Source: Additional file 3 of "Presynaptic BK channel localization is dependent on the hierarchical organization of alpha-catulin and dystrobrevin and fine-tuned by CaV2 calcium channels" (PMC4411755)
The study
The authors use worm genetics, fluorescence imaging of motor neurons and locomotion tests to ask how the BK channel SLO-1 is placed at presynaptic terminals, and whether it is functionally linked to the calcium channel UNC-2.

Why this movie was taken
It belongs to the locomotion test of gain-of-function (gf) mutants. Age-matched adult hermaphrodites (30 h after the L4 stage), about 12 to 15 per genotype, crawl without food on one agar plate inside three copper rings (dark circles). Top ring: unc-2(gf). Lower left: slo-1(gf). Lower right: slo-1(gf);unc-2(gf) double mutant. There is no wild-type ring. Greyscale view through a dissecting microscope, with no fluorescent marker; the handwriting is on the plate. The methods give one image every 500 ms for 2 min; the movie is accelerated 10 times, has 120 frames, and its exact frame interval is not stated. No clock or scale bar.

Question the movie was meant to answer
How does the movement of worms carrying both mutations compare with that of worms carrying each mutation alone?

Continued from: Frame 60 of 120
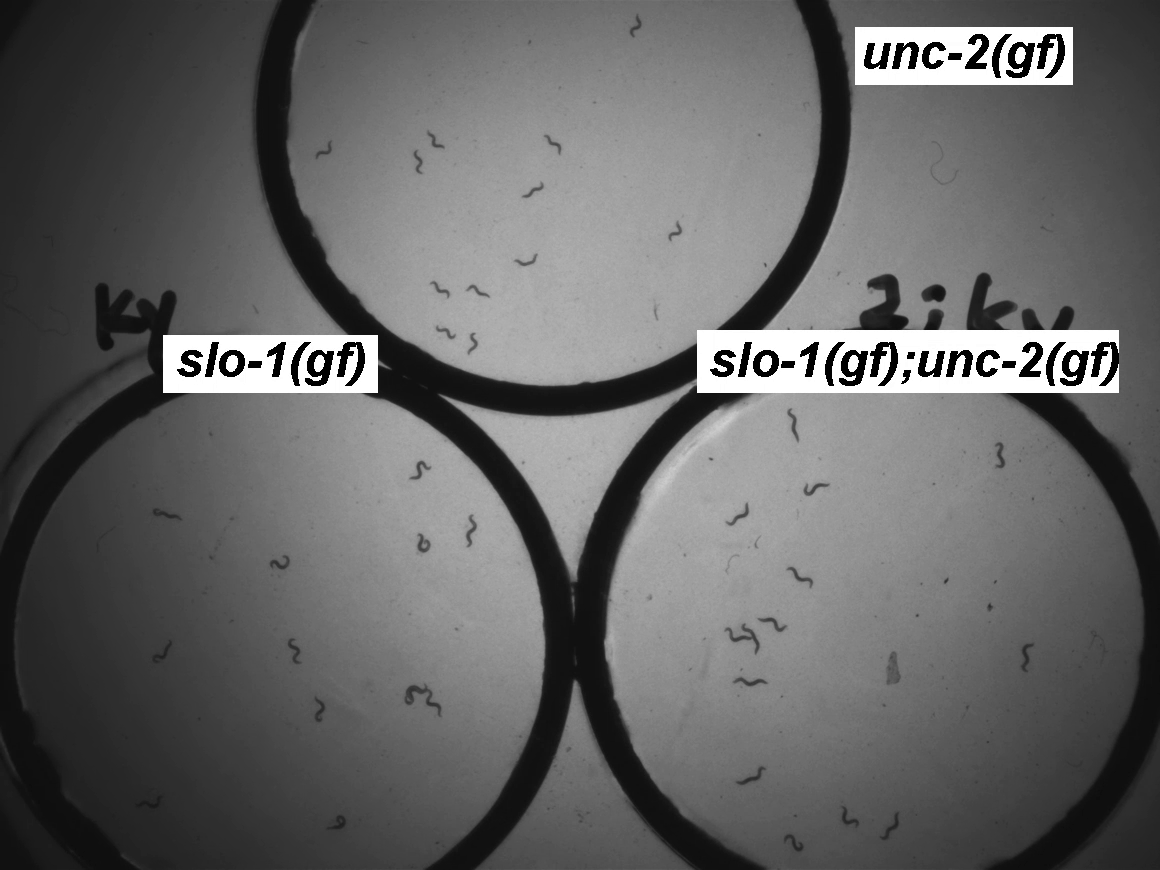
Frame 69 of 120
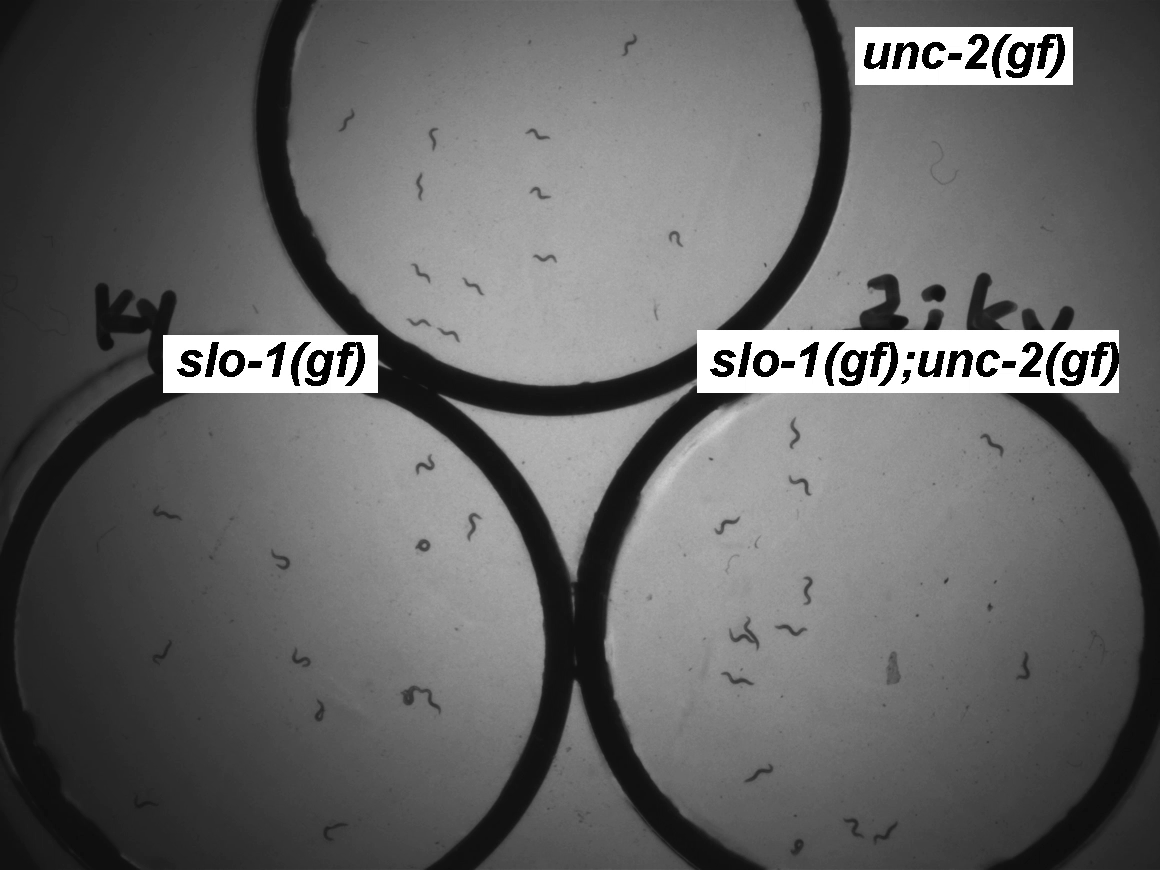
The three genotypes now separate into a graded order of propulsion. Most unc-2(gf) worms travel about two-thirds of a body length or more, and one clearly exceeds a full length. Double mutants mostly gain a fifth to a half, while slo-1(gf) worms barely move. This intermediate output supports partial rescue: extra calcium through UNC-2 probably restores some release, but SLO-1 still shortens depolarization, and the same calcium could recruit more of it.

Deep bending has different outcomes. A lower unc-2(gf) worm coils briefly, reopens and crawls away in a regular wave, as in an omega turn, though another loops and reopens in place. In slo-1(gf), two loops open with little travel, and one worm tightens into a closed ring and stays there, so the earlier remark that no worm locks in one posture no longer holds for this ring. A double mutant near the copper also rolls into a closed ring early on and only begins to loosen by the end, so deep curling is not unique to slo-1(gf). Sustained one-sided contraction fits weak alternation, but the movie cannot show whether excitation or inhibition fails. Among double mutants, the stalled pair stays tangled while its neighbour leaves.

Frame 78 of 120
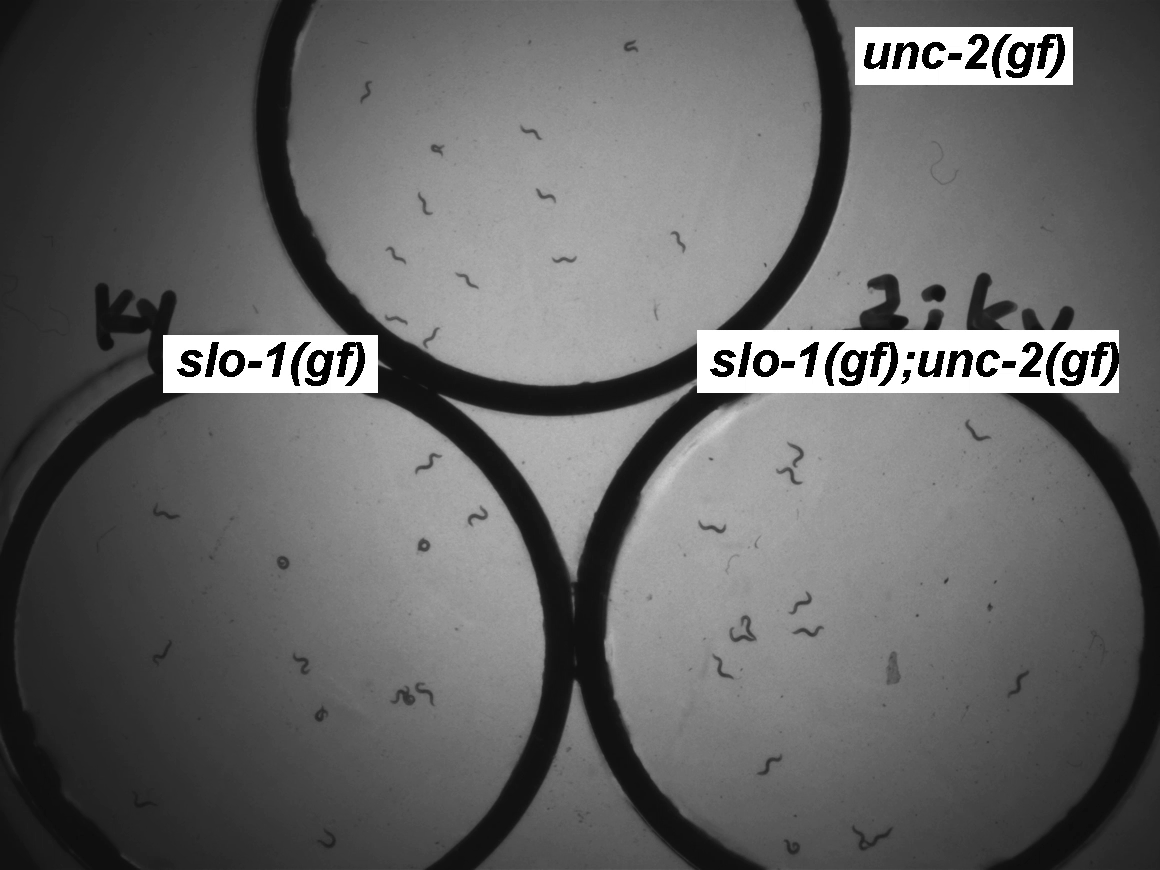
The slo-1(gf) motor circuit now holds some bends instead of cycling through them. The worm already closed into a ring stays closed on the same spot, and a hooked neighbour tightens into a second ring by mid-interval and keeps it. Most others barely move. Prolonged one-sided bending without a counter-bend fits poor alternation of motor neuron output, but a thin film of moisture could also help hold a self-touching body closed.

Most free-moving double mutants again crawl a third to a half of a body length, in directions that bring two pairs together. Their drive thus propagates along the body, consistent with UNC-2 calcium entry restoring release. The old tangled pair remains stalled. The ringed worm near the copper opens into a U by mid-interval and then curls up again, so its bending muscles do alternate, unlike those of the two lasting slo-1(gf) rings.

The unc-2(gf) worms are split: two travel about a body length or more, one coils, one near the copper reorients, and several hardly advance. Step by step they still move about one and a half times as fast as the double mutants for their length, but uneven travel narrows the difference in net shift.

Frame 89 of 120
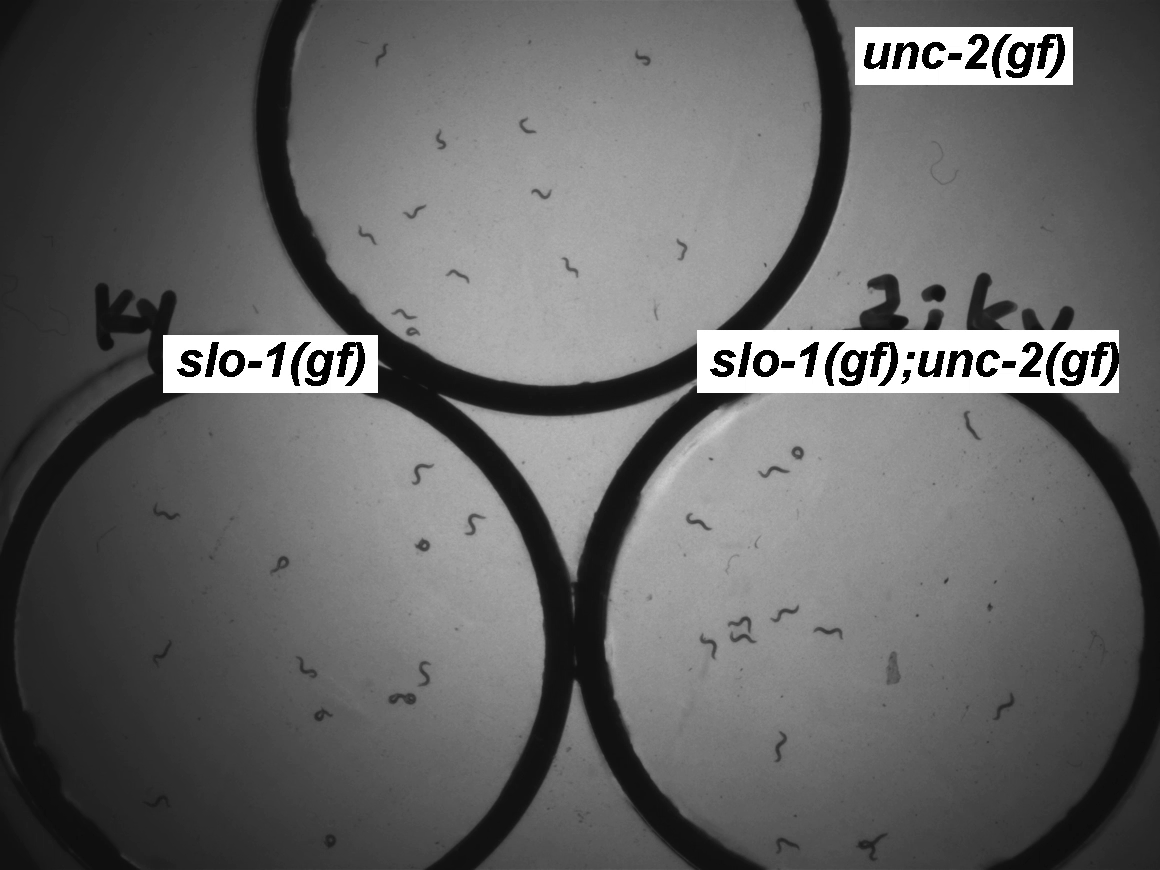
The slo-1(gf) motor circuit lets go of deep bends slowly rather than losing the ability to end them. The second worm to have closed into a ring opens a free end from mid-interval, so moisture was not holding it permanently. The longer-ringed neighbour stays almost closed throughout, however, and a hooked worm near the lower edge closes into a new ring. Travel stays poor: several slo-1(gf) worms barely move, although one leaves a cluster by about half a body length and another creeps forward.

Double mutants reach the same tight posture but propel better between bends. The lower curled worm rolls up fully, then uncurls at the end, and another rings up beside its partner, which crawls away. Many free worms gain half a body length or more, two about seven-tenths, and the long-stalled pair begins to loosen. UNC-2 calcium entry thus probably restores wave drive without abolishing curling.

The unc-2(gf) worms stay mixed: two exceed a body length, but several double back along their own track, a coil reopens with little travel, and one curls near the copper.

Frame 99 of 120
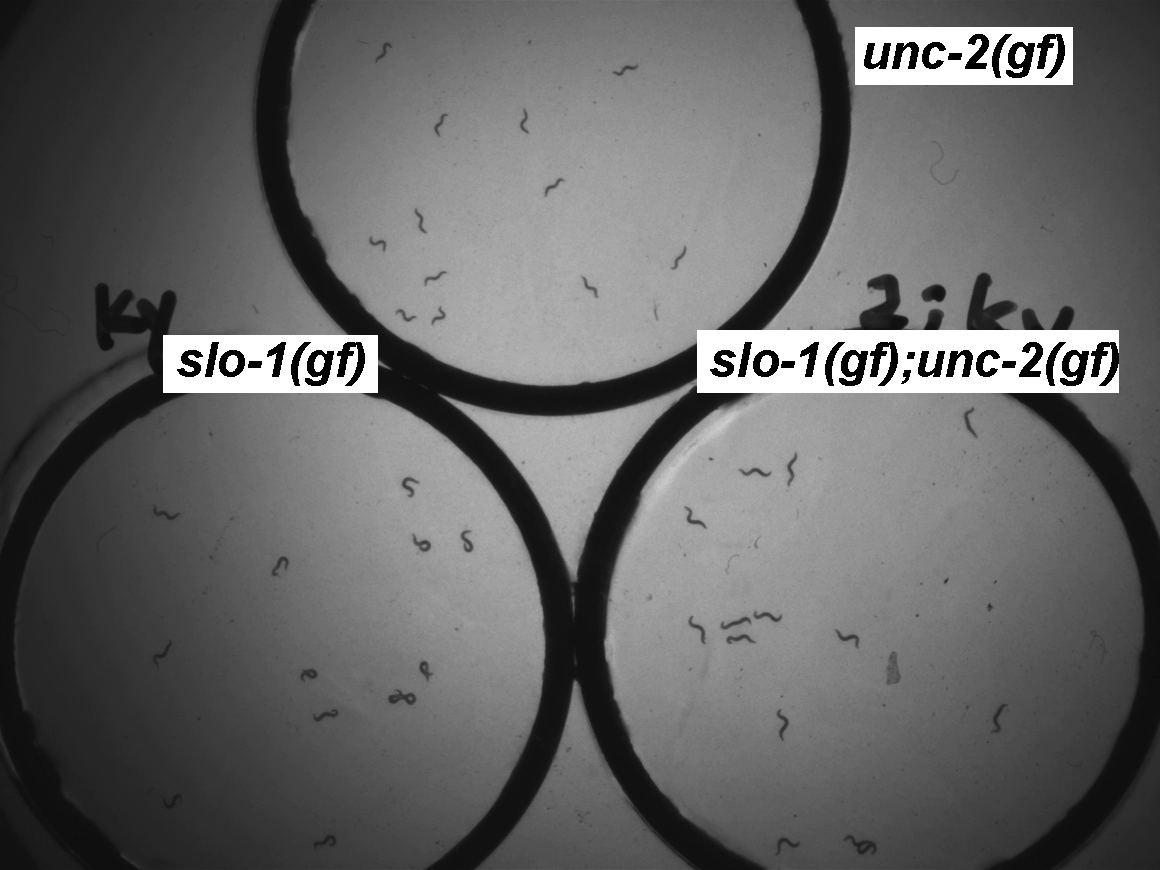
Deep bends lead to different outcomes in the three genotypes. In slo-1(gf), two lower rings open into waves, one early and one only at the end, but neither worm leaves its spot. Three others close S-shapes into loops, and the long-ringed worm frees only one end. Opening is thus not always slow, as the last note implied; what fails more consistently is the propagated wave after the bend, fitting weak or poorly sequenced motor neuron output. A few slo-1(gf) worms still shift by about half a body length.

Among double mutants, the ringed worm opens early into an extended wave and moves off by about half a body length, the long-stalled pair straightens side by side, and many others gain about half a body length. UNC-2 calcium entry probably restores enough release to resume propulsion, although a lower pair stays tangled.

The unc-2(gf) worm curled near the copper reopens quickly and crawls inward about a body length, as in an escape turn. Others barely progress, and about a third of these worms double back. They therefore move faster than the double mutants from frame to frame but gain no more net distance here, relative to body length.

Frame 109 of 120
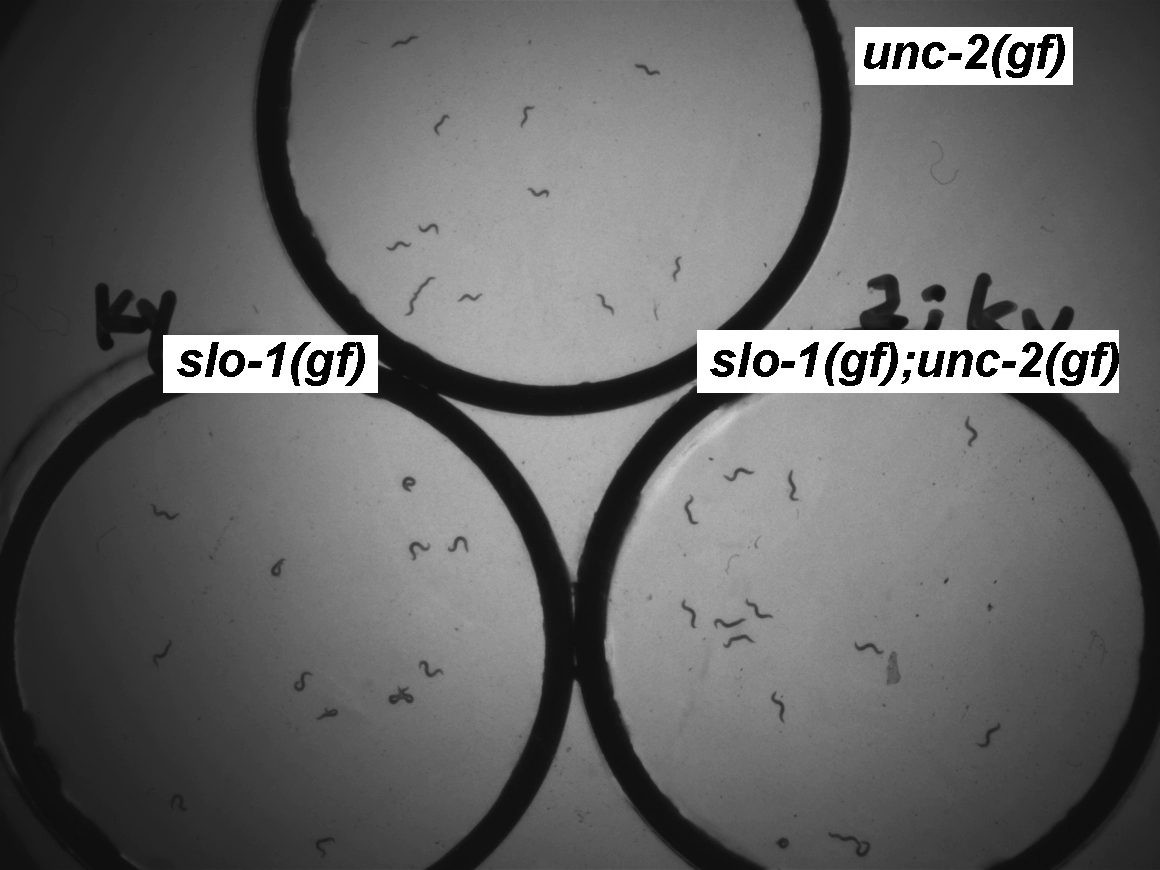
The unc-2(gf) circuit completes deep turns quickly and goes back to regular waves. Two worms in open agar coil around mid-interval and reopen by its end, and a third curls and reopens nearer the ring. Contact with copper therefore cannot explain every such turn; in other work, worms off food make frequent spontaneous omega turns as they search. Travel remains uneven: one worm covers about a body length and another somewhat less, while others hardly move.

In slo-1(gf), bends still change without producing travel. The long-ringed worm finally opens into an S and two looped neighbours unfold, all almost in place. Another curls into a ring by mid-interval and stays there, and two more tighten late. This supports poor propagation of motor drive, rather than muscle that cannot relax.

Most free double mutants crawl about half a body length in extended waves, one a little further, although another curls into a ring and the lower pair only partly untangles. UNC-2 calcium entry probably restores sequenced output, not full mobility.

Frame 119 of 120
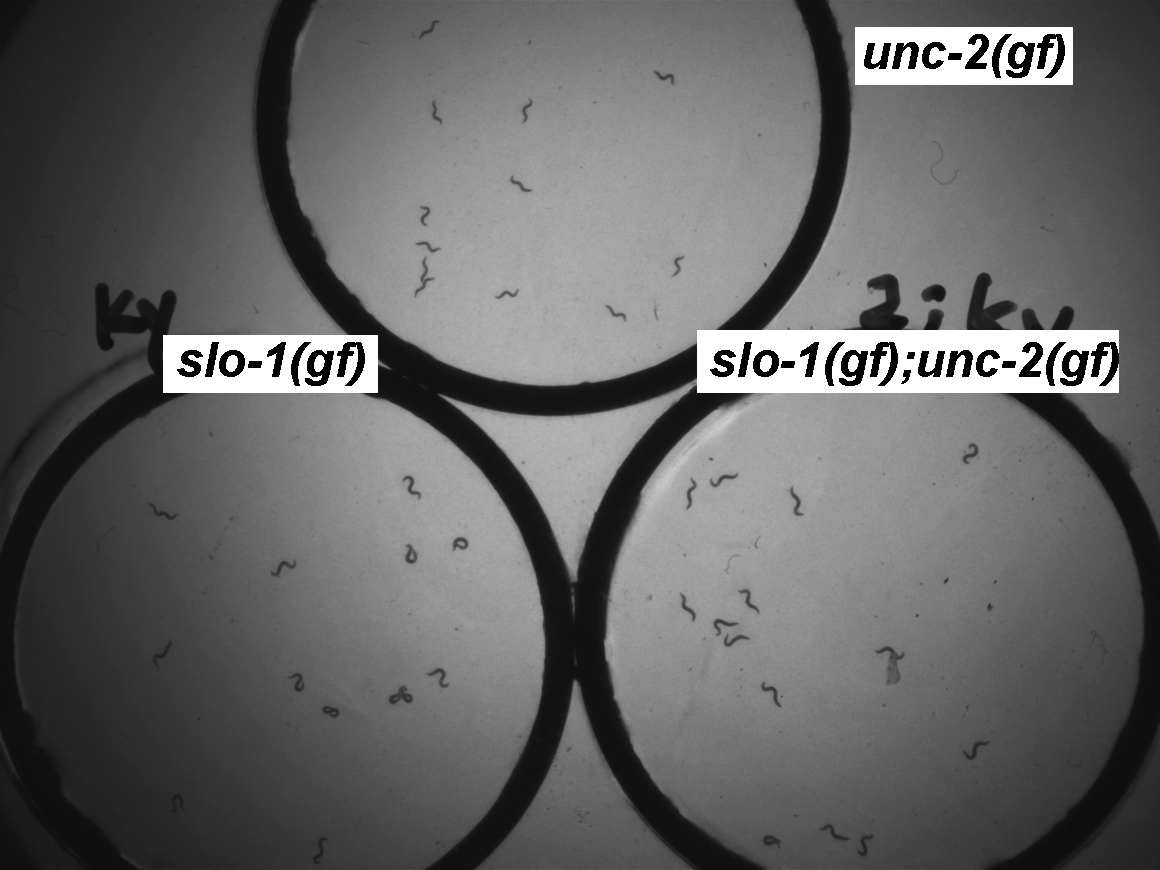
The slo-1(gf) motor circuit ends as it behaved throughout: it makes and releases deep bends without propagating them into travel. The worm ringed at the last note unfolds early into an S, and a looped one opens into a wave, while two neighbours progressively close into rings. All four stay almost in place. Bending muscle is therefore active, and weak or poorly sequenced neuronal release, cut short by overactive SLO-1, remains the likelier fault.

The unc-2(gf) circuit clears a bend faster here: one worm coils briefly, then reopens into an S. A few others cover about a body length, though some hardly move.

Most free double mutants shift by a third to a half of a body length, and the lower pair separates. They move more slowly for their length than unc-2(gf), yet in smooth arcs with no clear doubling back. The ringed worm straightens, then curls again, so rescue does not abolish deep bending. Overall, added UNC-2 calcium entry probably offsets much of the SLO-1 brake on propulsion; without wild type, the movie cannot show how near normal this is.

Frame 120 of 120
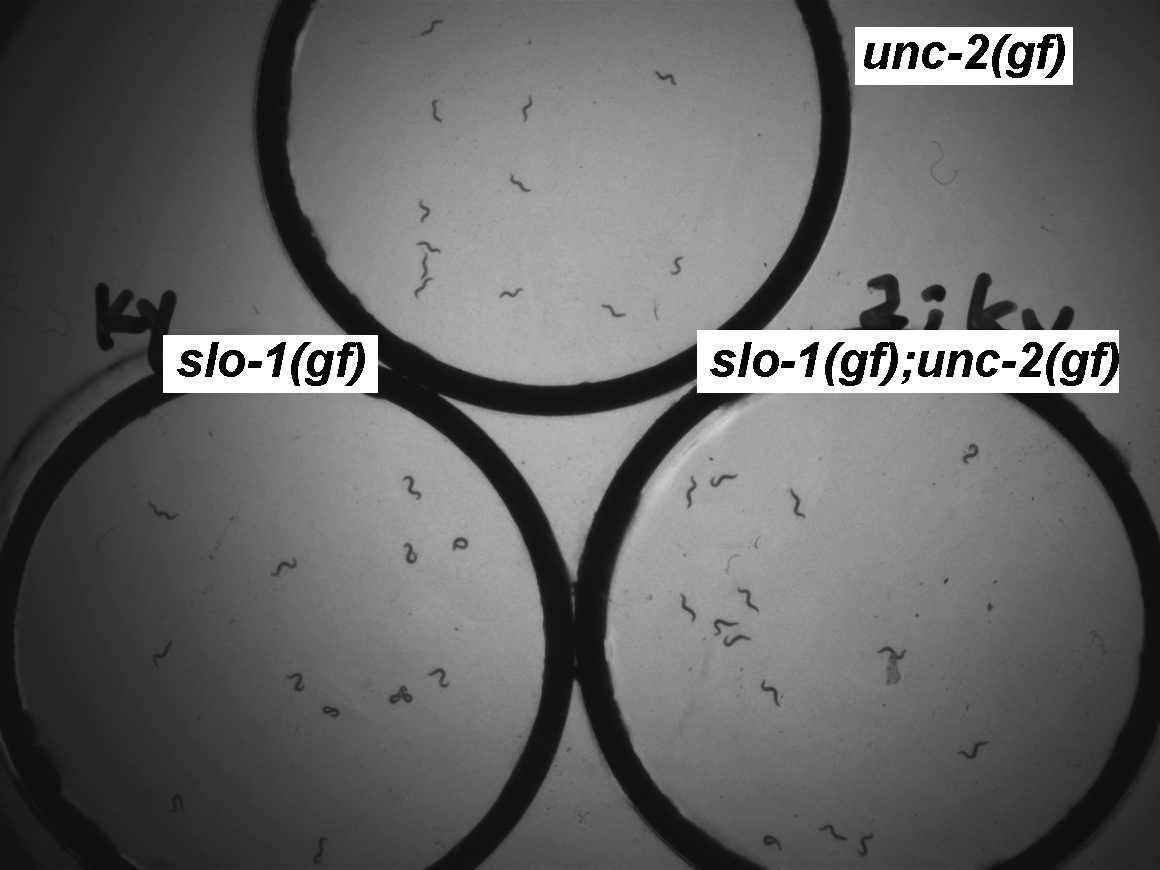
The unc-2(gf) motor circuit passes its body wave along within this single frame step: several worms shift by about a tenth of a body length, and one remodels a hooked posture into a shallower zigzag as it moves. Double mutants keep extended waves but advance less, by a few hundredths of a body length, while the slo-1(gf) worms hold nearly the same posture and place. One slo-1(gf) loop begins to open at one end without travelling, so this worm is already releasing its bend, as others did before, while its neighbour stays ringed.

One step is too short to rank the genotypes by itself, but it agrees with the longer intervals: slo-1(gf) is consistently the poorest at propulsion, and added UNC-2 activity improves it, probably by letting in enough calcium to restore transmitter release against overactive SLO-1. The double mutants have moved fewer body lengths per frame than unc-2(gf) in every tracked interval, even when frequent doubling back in unc-2(gf) made net shifts equal. Release itself was never measured here.

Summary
Worms crawl when motor neurons contract one side of the body, relax the other, and pass that bend along. UNC-2 supplies the calcium for transmitter release; SLO-1 repolarizes the terminal and limits release. Frame 1 is almost identical to frame 120, so it probably belongs at the end. Its postures are not a starting state, and the jump to frame 2 is not travel. With no stated interval, times are frame numbers.

From frame 2 onward, slo-1(gf) worms kept bending, looping and reopening, yet most stayed near the same spot; those followed individually ended within about a body length of their frame 32 positions. Double mutants turned waves into travel along long, smooth arcs, typically a third to a half of a body length per ten frames. One crossed about four and a half body lengths between frames 32 and 120. Some still coiled (32, 66, 89, 109) or stalled in contact with others. The unc-2(gf) worms moved fastest but jaggedly, with fast crawls (69, 89), quick turns (109) and frequent doubling back.

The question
Largely answered within the three mutants. Between frames 2 and 119, typical speed was about 0.07 body lengths per frame in unc-2(gf), 0.04 in double mutants and 0.01 in slo-1(gf), the last partly posture change. This order held in every tracked interval, so unc-2(gf) substantially but incompletely restores slo-1(gf) propulsion. Because unc-2(gf) worms are about a fifth shorter, double mutants reach about four-fifths of their absolute speed. Net shifts often overlapped (22–32, 89–99) because unc-2(gf) worms doubled back: in 29 of 113 worm-intervals, against 2 of 129 in double mutants. So the correction appears to run both ways: unc-2(gf) restores travel to slo-1(gf), and slo-1(gf) suppresses unc-2(gf) doubling back. Touching worms were left out, each genotype has one ring, and without wild type the movie cannot say whether movement is normal. It fits UNC-2 calcium entry offsetting the SLO-1 brake, but parallel effects on excitability would look the same, so it does not prove that the channels are physically or directly coupled.

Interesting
1. The slo-1(gf) worms bend deeply without propagating the bend; one ring lasted from about 63 to 99 before opening. In other work a slo-1(gf) strain has a smaller, briefer evoked response (PMC5295816), so weak release is likely; motor output may also be poorly sequenced, or GABA release reduced. The dissociation is fairly certain, its cause a guess. Curvature kymographs, muscle calcium imaging and slo-1(gf) expressed only in cholinergic neurons, GABAergic neurons or muscle would test it.

2. The double mutants regain travel but a few worms still coil, one repeatedly near the copper (66, 83, 109). Propulsion and bend depth may depend on different neurons, or on SLO-1 in muscle, which UNC-2 would not correct; other work assigns crawling speed to neuronal SLO-1 (PMC5295816). Confidence is moderate to low, because turns also coil the body. Scoring coil rate and duration alongside wild type, with cell-specific unc-2(gf), would help.

3. The unc-2(gf) worms double back in open agar as well as near copper, while the double mutants almost never do. An unc-2(gf) strain is known to reverse about six times as often as wild type and to shift the balance toward excitation (PMC6713474). Overactive SLO-1 may quiet the interneurons that command reversal, or simply bring release back toward normal. Confidence in the difference is high, in the site low, since head and tail are hard to tell apart here. Tracking at higher magnification with wild type, and slo-1(gf) expressed only in reversal interneurons of unc-2(gf) worms, would test this.

